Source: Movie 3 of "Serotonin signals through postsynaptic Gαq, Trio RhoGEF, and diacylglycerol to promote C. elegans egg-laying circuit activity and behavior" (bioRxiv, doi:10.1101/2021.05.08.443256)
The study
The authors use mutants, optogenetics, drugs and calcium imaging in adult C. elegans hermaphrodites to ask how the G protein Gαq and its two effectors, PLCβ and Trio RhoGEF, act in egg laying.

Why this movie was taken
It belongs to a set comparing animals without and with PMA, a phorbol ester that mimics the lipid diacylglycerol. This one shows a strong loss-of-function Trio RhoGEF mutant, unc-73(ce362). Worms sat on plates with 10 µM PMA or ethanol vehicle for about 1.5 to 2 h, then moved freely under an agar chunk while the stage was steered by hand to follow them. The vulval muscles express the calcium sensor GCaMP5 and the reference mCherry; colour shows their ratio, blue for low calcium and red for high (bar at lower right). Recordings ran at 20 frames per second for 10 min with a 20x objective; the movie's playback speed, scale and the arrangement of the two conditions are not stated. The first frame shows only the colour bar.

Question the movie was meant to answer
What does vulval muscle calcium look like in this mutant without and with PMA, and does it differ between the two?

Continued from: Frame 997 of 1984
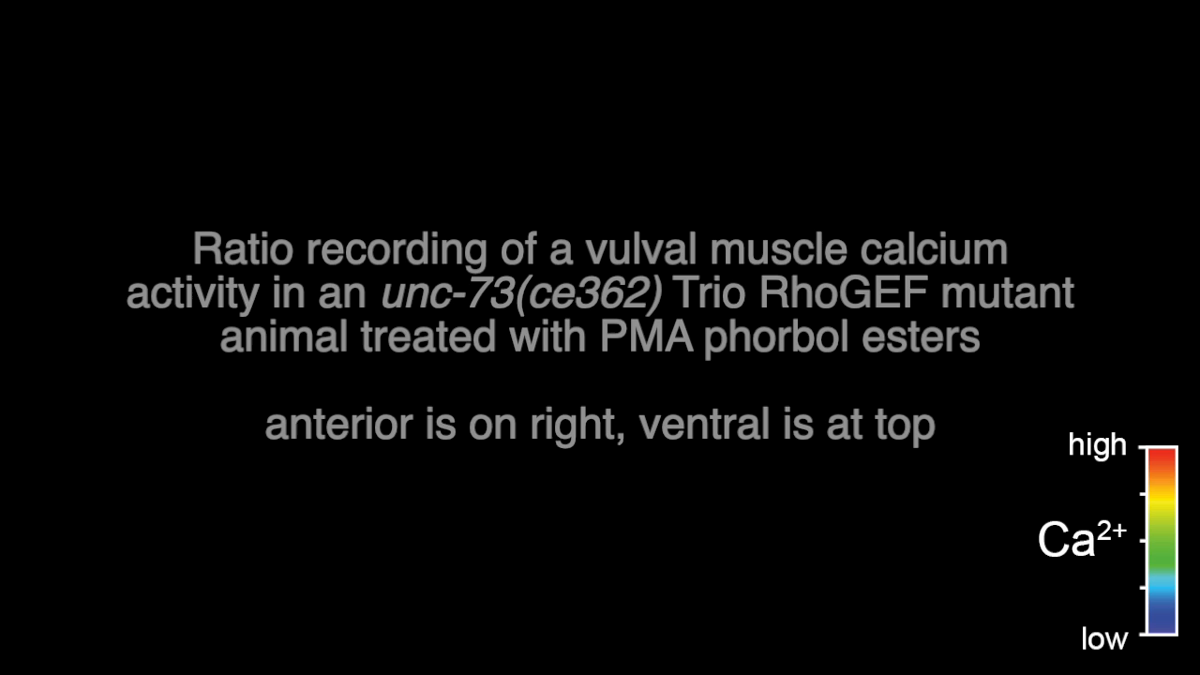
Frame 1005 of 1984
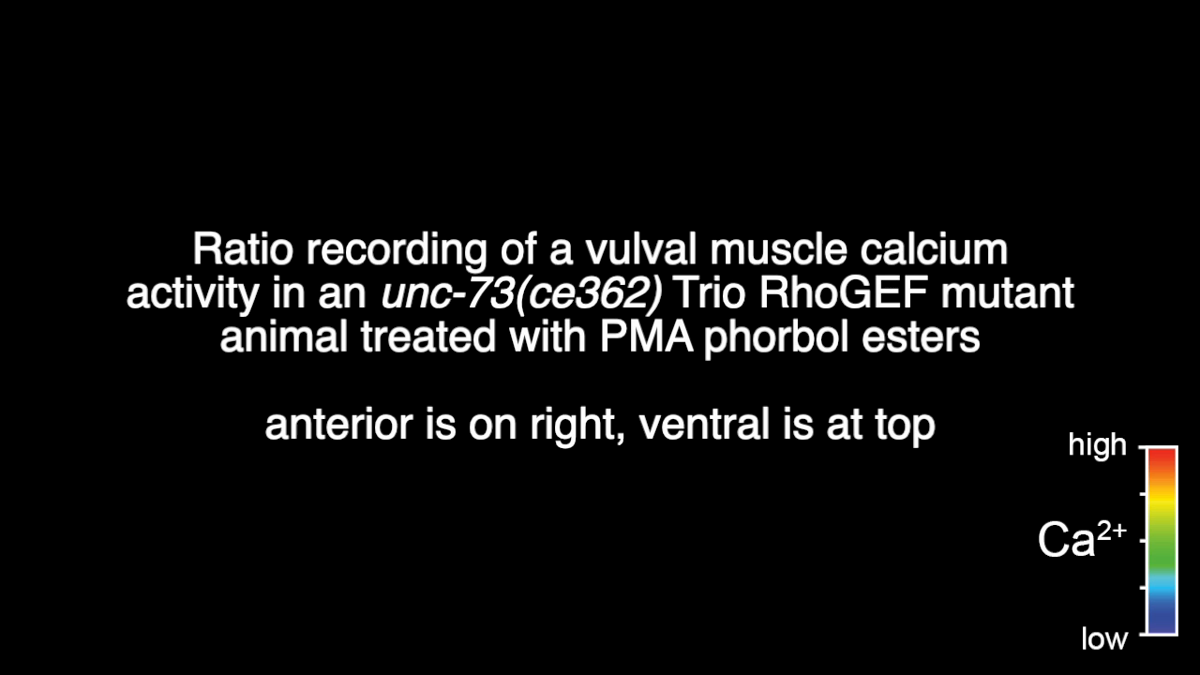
The PMA-treated mutant's vulval muscles are still out of view. Only the title has become fully legible, so their calcium is unknown and the drug's effect cannot yet be judged.

Unlike the control's caption, this one does not say that the animal is not moving. That does not show that PMA restored locomotion, but it raises a point to check. Diacylglycerol targets such as UNC-13 also promote acetylcholine release from motor neurons, so the drug could act on movement as well as on egg laying. If this worm bends its body, any vulval muscle transients timed to the bends could partly reflect regained rhythmic input. Transients in a still worm would point more directly to the egg-laying circuit or the muscles themselves. Because movement can also shift focus, a real transient should be a clear ratio rise within the muscles, ideally with visible contraction.

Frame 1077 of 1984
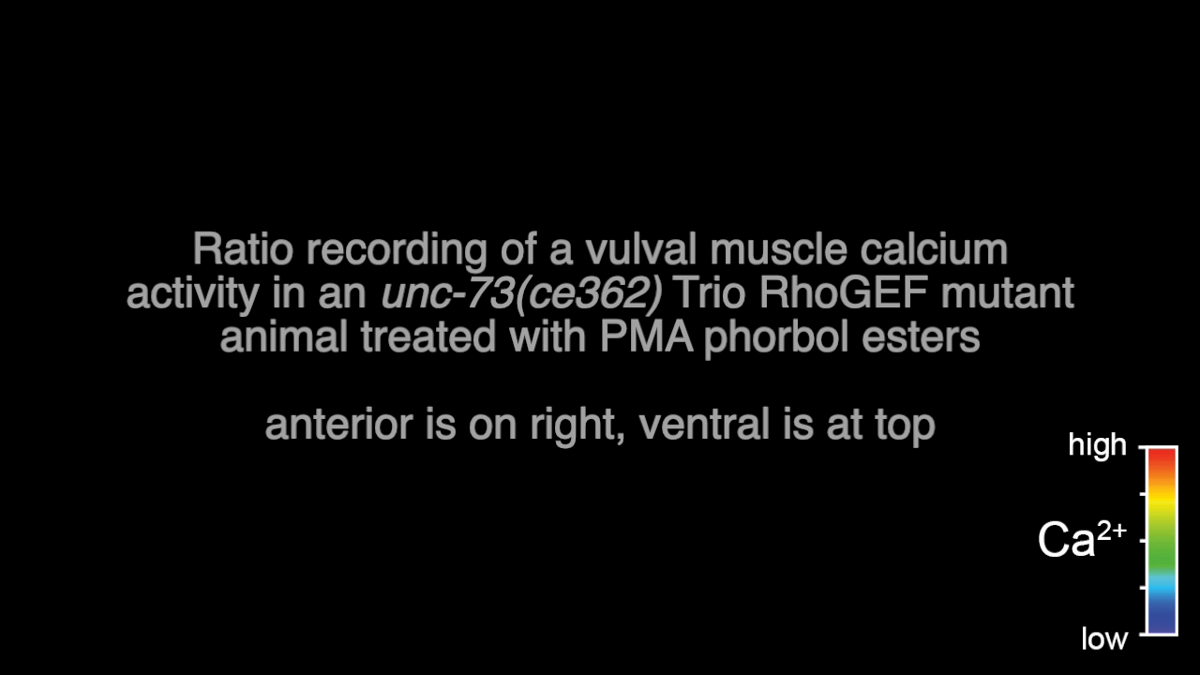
The PMA-treated mutant's vulval muscles have still not appeared; only the title is fading, so the drug's effect on their calcium remains unknown.

When they come into view, the pattern of any activity may hint at how PMA acts. In wild type, neurotransmitter release drives discrete transients, and strong ones rise together in the anterior and posterior groups. If PMA mainly raises release from the HSN or VC neurons through UNC-13, or makes the muscles easier to bring to threshold, the ratio should rise in brief, separate events and then fall back. A resting ratio that stayed high between events would instead suggest a standing change in muscle calcium handling, although comparing resting levels between two single animals is risky. Discrete transients alone would not tell neuronal from muscle action, because PMA reaches both.

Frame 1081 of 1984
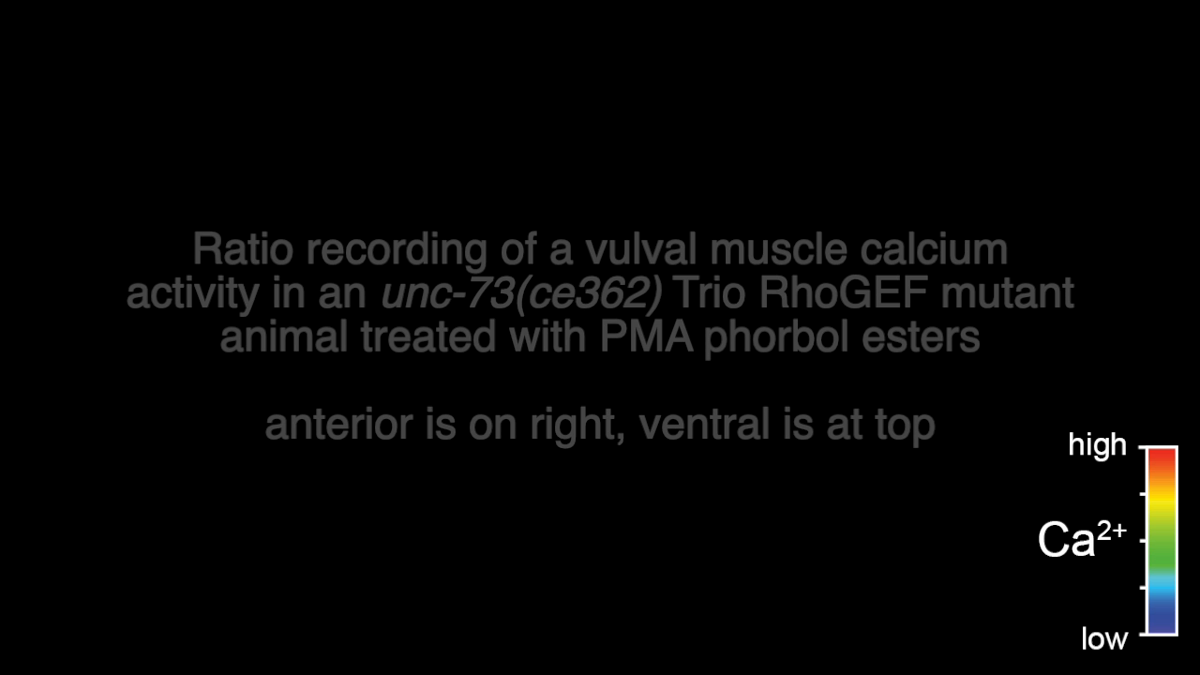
The PMA-treated mutant's vulval muscles are still not in view. Only the title has faded further, so this interval shows nothing about their calcium and neither supports nor weakens the idea that the lipid arm can excite the circuit when Trio signalling is low.

Once the animal appears, calcium and egg release should be judged separately. Opening the vulva needs a strong rise shared by the anterior and posterior muscles, but an egg emerges only if one is in position in the uterus. If the drug has already caused many eggs to be laid, the muscles could contract fully without releasing one. Strong transients without an egg would therefore still show that the muscles are being excited, and with less stretch from a full uterus they would point more toward PMA itself as the drive.

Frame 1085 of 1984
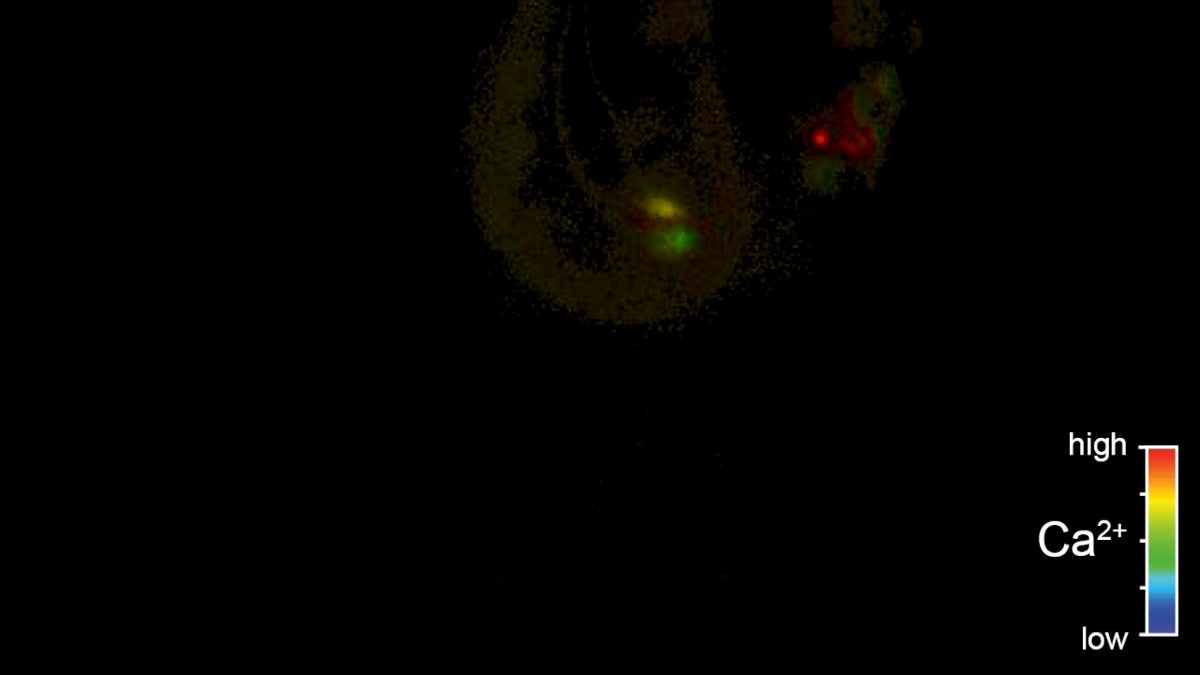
The PMA-treated mutant's vulval muscles come into view with unequal calcium. The group nearer the high-ratio cluster, followed along the body, sits at about 0.7 of the GCaMP5/mCherry scale, while its neighbour is near 0.5, only slightly above the untreated animal's 0.4 to 0.5. The difference could be a local twitch, with one group excited and the other still below threshold, or a lasting difference in resting level or focus. A rise and fall in later frames would be needed to call it a transient.

The body is sharply curved with the vulva on the concave side, so the bend could shorten or excite one group more than the other, but a single posture does not show that PMA restored movement. The high-ratio cluster lies apart from these muscles. A similar cluster appears near one end of the other PMA-treated worms and of untreated wild type in this set, so it is probably reporter expression in other cells of the body, not laid eggs or vulval activity. If the caption's orientation holds, it marks the anterior end and the brighter group is anterior.

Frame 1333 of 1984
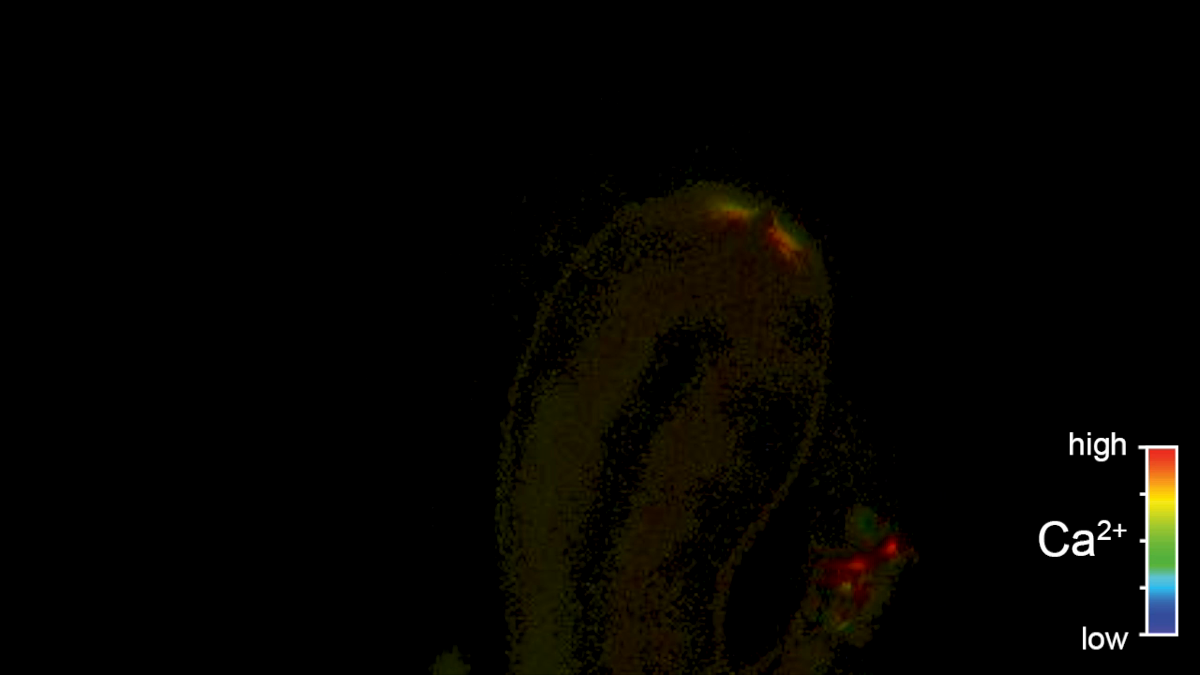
The PMA-treated mutant's vulval muscles drift upward in calcium but do not yet fire a strong transient. For about half of this interval, the group nearer the high-ratio cluster stays near 0.7 of the GCaMP5/mCherry scale and the other near 0.5, so the early difference was not a brief twitch. Both then climb slowly, reaching about 0.85 and 0.8, with the lower group making much of its gain at the end. The muscles hardly brighten, and they become longer with their centres almost twice as far apart, so they look stretched, not contracted.

The worm moves itself first one way and then the other, and the vulva passes from the concave to the convex side of a bend as the ratio climbs. Stretch on the opened ventral side, or input timed to the bend, could raise calcium in muscles that PMA has already made more excitable, though the changing curvature could alter focus. In wild type, HSN transients before egg release peak when the ventral muscles are most relaxed [PMC5142809], so this posture could prime the circuit. Both groups now sit well above the untreated animal's level. No egg or vulval opening is visible.

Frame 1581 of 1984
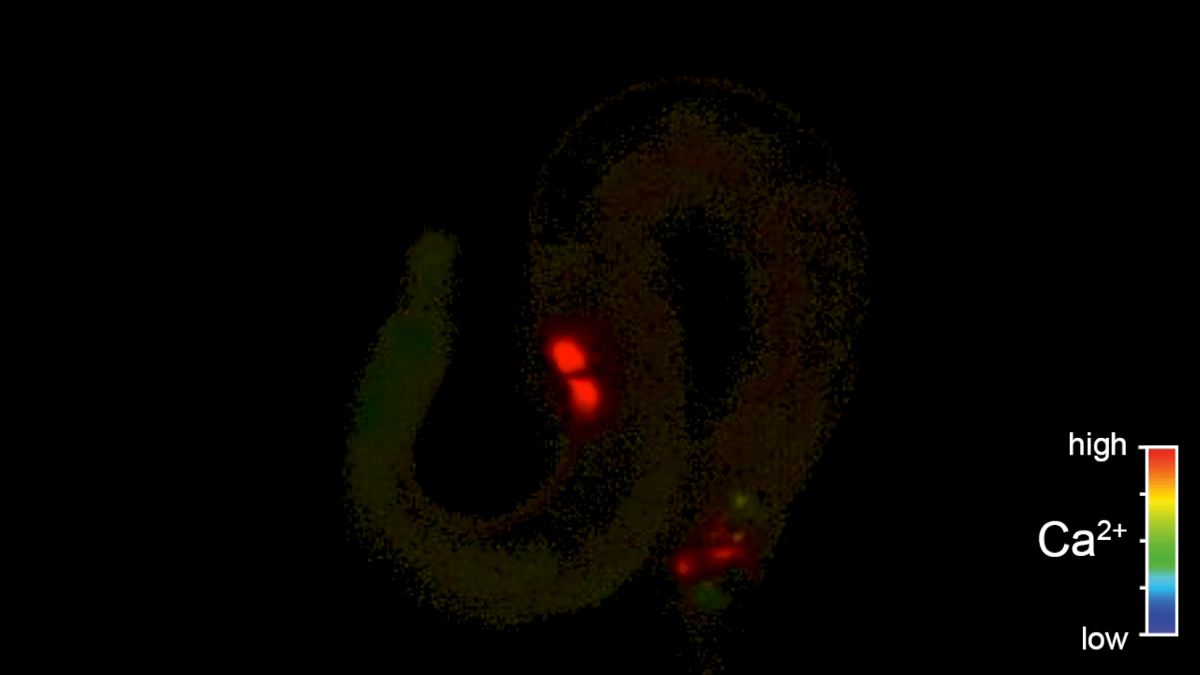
The PMA-treated mutant's vulval muscles progress from one-sided excitation to a strong transient shared by both groups. The group farther from the high-ratio cluster jumps to the top of the GCaMP5/mCherry scale within a few frames and more than doubles in brightness, while its neighbour climbs only slowly and barely brightens. The first group then fades, although its ratio stays near saturation. Both groups next surge together within about a dozen frames, each doubling in brightness. Their centres move about 40% farther apart at the peak and then draw together as the muscles become shorter and rounder, as contracting muscles would. The brief separation could be the vulval lips being pulled open, but opening is not resolved.

One-sided excitation probably brings only one group past threshold, whereas the later event recruits both, perhaps through shared neuronal input and electrical coupling. The shared surge begins with the vulva on the convex side and stays high as the body slides it toward a concave bend, so focus alone does not explain it. Repeated excitation suggests that lasting diacylglycerol-target activation can drive these muscles despite weak Trio signalling, though PMA's site of action remains open. No egg is visible.

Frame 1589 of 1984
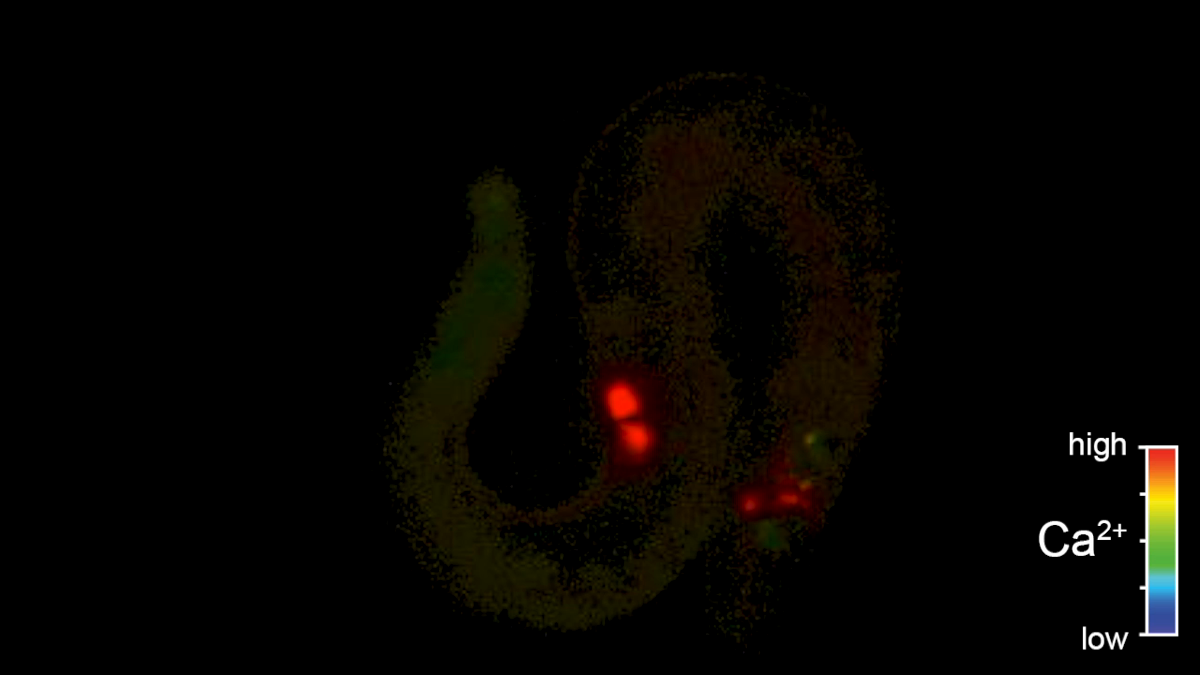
The PMA-treated mutant sustains its strong transient, with both vulval muscle groups at the top of the GCaMP5/mCherry scale and still short and compact. The ratio is saturated, but the group farther from the high-ratio cluster is already losing brightness while its neighbour holds steady, so calcium clearance may be starting to win in one group first. No egg is visible, so coordinated excitation has not been shown to lead to laying.

The animal is also crawling. The limb carrying the vulva slides toward the bottom of the bend while both ends slide the opposite way, a pattern that stage movement alone could not produce. Lasting activation of diacylglycerol targets may therefore support locomotion too, probably through motor neuron transmitter release, and bend-timed input may help drive the muscles.

The body advances with the end away from the cluster leading. If the caption still holds and the cluster end is the head, this is backward movement, but the body outline does not settle which end is which.

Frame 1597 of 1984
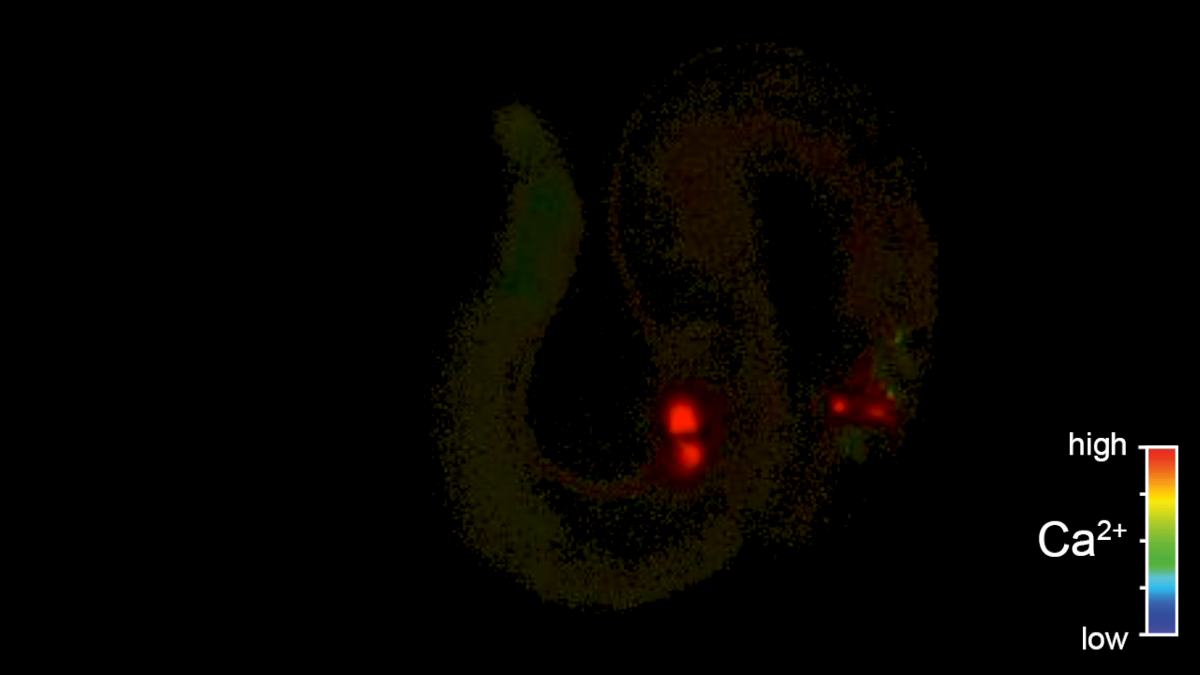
The PMA-treated mutant keeps both vulval muscle groups strongly excited while its body continues to crawl. Both stay at the top of the GCaMP5/mCherry scale and compact, with the gap between them nearly unchanged. The group farther from the high-ratio cluster continues to fade in brightness while the other holds, so the two groups may be leaving the peak at different speeds even though saturation hides this in the ratio. No egg appears, and vulval opening cannot be judged.

The vulva still slides along its limb toward the concave bend while both body ends move the opposite way. High calcium here does not conflict with bend-timed input: in wild-type active phases, twitch transients peak as the vulva nears the ventral bend, where VA and VB motor neurons probably excite vm1 together with the neighbouring ventral body wall muscles [PMC5142809]. Motor neuron input strengthened by PMA could therefore help to prolong this transient, alongside more excitable muscles.

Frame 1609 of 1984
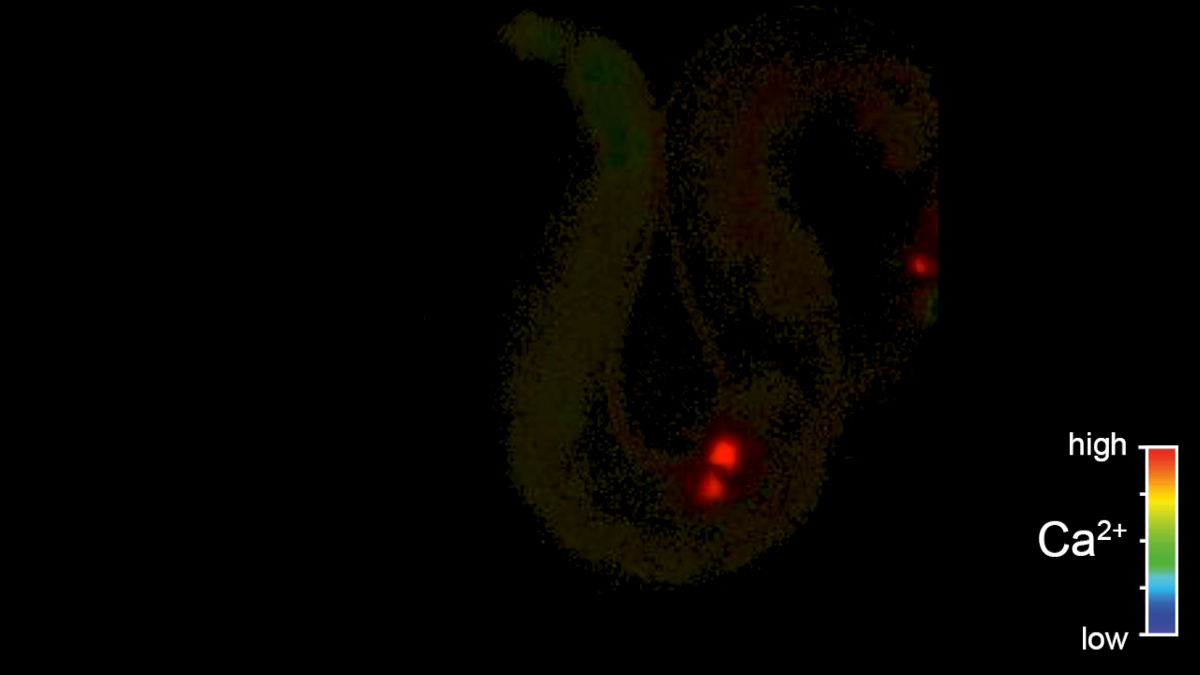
The PMA-treated mutant's vulval muscles stay strongly excited while the worm crawls the vulva into the concave part of its bend. Both groups remain at the top of the GCaMP5/mCherry scale and compact, and the pair tilts as its body segment turns. Both lose some brightness, the group nearer the bottom of the bend having faded most, without a clear fall in ratio, so the transient is probably past its peak.

Ventral body wall muscles beside the vulva are probably shortening here, yet excitation does not visibly switch off. That matches wild-type active phases, in which the motor neurons that shorten this side are thought to excite vm1 at the same time [PMC5142809], so it does not show that PMA has freed the muscles from bend timing. With no egg visible, productive vulval opening is still unproven.

The end away from the cluster leads and swings sideways while the cluster end follows along the body's path. The captioned orientation would make this a reversal; the swinging alone cannot show that the leading end is the head.

